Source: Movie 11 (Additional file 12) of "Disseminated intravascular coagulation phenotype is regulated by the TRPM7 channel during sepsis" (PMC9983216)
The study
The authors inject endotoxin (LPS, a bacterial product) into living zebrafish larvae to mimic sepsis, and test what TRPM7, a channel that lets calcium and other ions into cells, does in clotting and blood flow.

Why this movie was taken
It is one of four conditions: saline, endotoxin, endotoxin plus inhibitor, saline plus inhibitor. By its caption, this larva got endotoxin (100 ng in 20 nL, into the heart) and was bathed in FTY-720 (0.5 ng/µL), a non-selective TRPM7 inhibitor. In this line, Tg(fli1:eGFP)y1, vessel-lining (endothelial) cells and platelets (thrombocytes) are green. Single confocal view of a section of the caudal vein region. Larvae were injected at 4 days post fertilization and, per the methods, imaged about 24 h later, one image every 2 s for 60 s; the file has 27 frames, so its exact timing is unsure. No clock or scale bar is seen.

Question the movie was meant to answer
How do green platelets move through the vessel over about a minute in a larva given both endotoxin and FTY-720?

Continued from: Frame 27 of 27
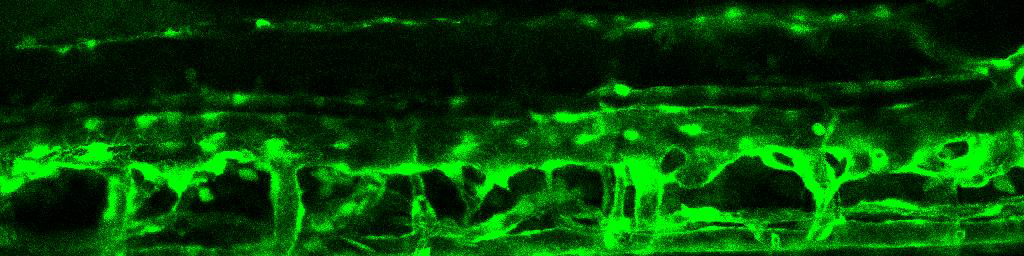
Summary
The caudal vein carries blood back toward the heart between endothelial walls, beside a venous plexus. Beyond the plexus a straight vessel, probably the caudal artery, carries cells too; on the vein's other side lies a dark tube, probably the hindgut. Fli1:eGFP marks endothelium and thrombocytes, so persistence is the main clue to which is which. Walls and struts stayed throughout, while oval or rod-shaped cells, probably thrombocytes, kept turning over. At a nominal 2 s per image, the first set was exchanged by frame 2 (about 2 s). Apparent contacts with the vein wall in frames 3–10 (about 4–18 s) mostly ended within one image; one compact cell beyond the plexus stayed for frames 1–3 and left by frame 4. Over roughly frames 3–14 a swelling travelled tailward along the probable hindgut, briefly indenting the vein in frames 9–10. The vein held no distinct passing cell in frames 15–19 (about 28–36 s), though cells crossed the artery in frames 15, 17 and 19. A burst at frame 22 (about 42 s) had moved headward by frame 23. More arrived by frame 25, and their possible contacts had ended or changed by frame 27 (about 52 s). No growing aggregate or blockage appeared.

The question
The movie answers partly. Thrombocytes moved through the vein separately and in uneven bursts, leaving their positions within one image, with no sustained capture or clot in this plane. As a group they shifted toward one end, presumably the head, often by about two-fifths of the visible channel per image (frames 9–12, 20–21, 22–23, 25–26), although not every cell can be matched. Without a scale bar or sure timing, this cannot become a speed. Slow rolling or capture outside the plane could be missed. In the companion movies, one larva each, the vein showed about 1 passing cell per image with endotoxin alone, 2 with saline and 3 with saline plus FTY-720, against 3 here; no movie showed a growing clump. Single larvae in different fields cannot credit FTY-720, and its non-selectivity leaves TRPM7's role unproven.

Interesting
1. Thrombocytes arrived in bursts separated by lulls, more unevenly than chance arrival at a steady rate predicts. Part of this is the same group being counted twice as it crosses the field. Upstream holding and release, or uneven routing into the plexus, are possible. Confidence is moderate for the pattern and low for the cause. Fast imaging of labelled red cells and thrombocytes upstream and downstream would test it.

2. Elongated cells slanted one way in the vein and the opposite way in the vessel beyond the plexus, here and in the three companion movies. Motion during line scanning would do this if the two vessels flow in opposite directions, so shape records direction, and rounder cells (frames 19, 27) might mark slower moments. Confidence is high for the pattern and moderate for the cause. Reversing the scan direction and imaging alongside the heartbeat would test it.

3. The dark tube swelled in a wave moving tailward, pressing the vein's wall inward by a few percent of the field's height before it sprang back, without stopping the flow. Peristalsis is known in larval gut [PMC8821699]. Confidence is high for the wave, moderate that the tube is hindgut. Transmitted light or a gut marker would decide.

4. One oval body stayed in the vein while neighbours came and went. It is either an endothelial cell in the near or far wall or an attached, non-recruiting thrombocyte; its tapered ends slightly favour endothelium. Confidence is low. A thrombocyte-specific reporter such as cd41, with z-stacks and an endothelial nuclear marker, would decide.

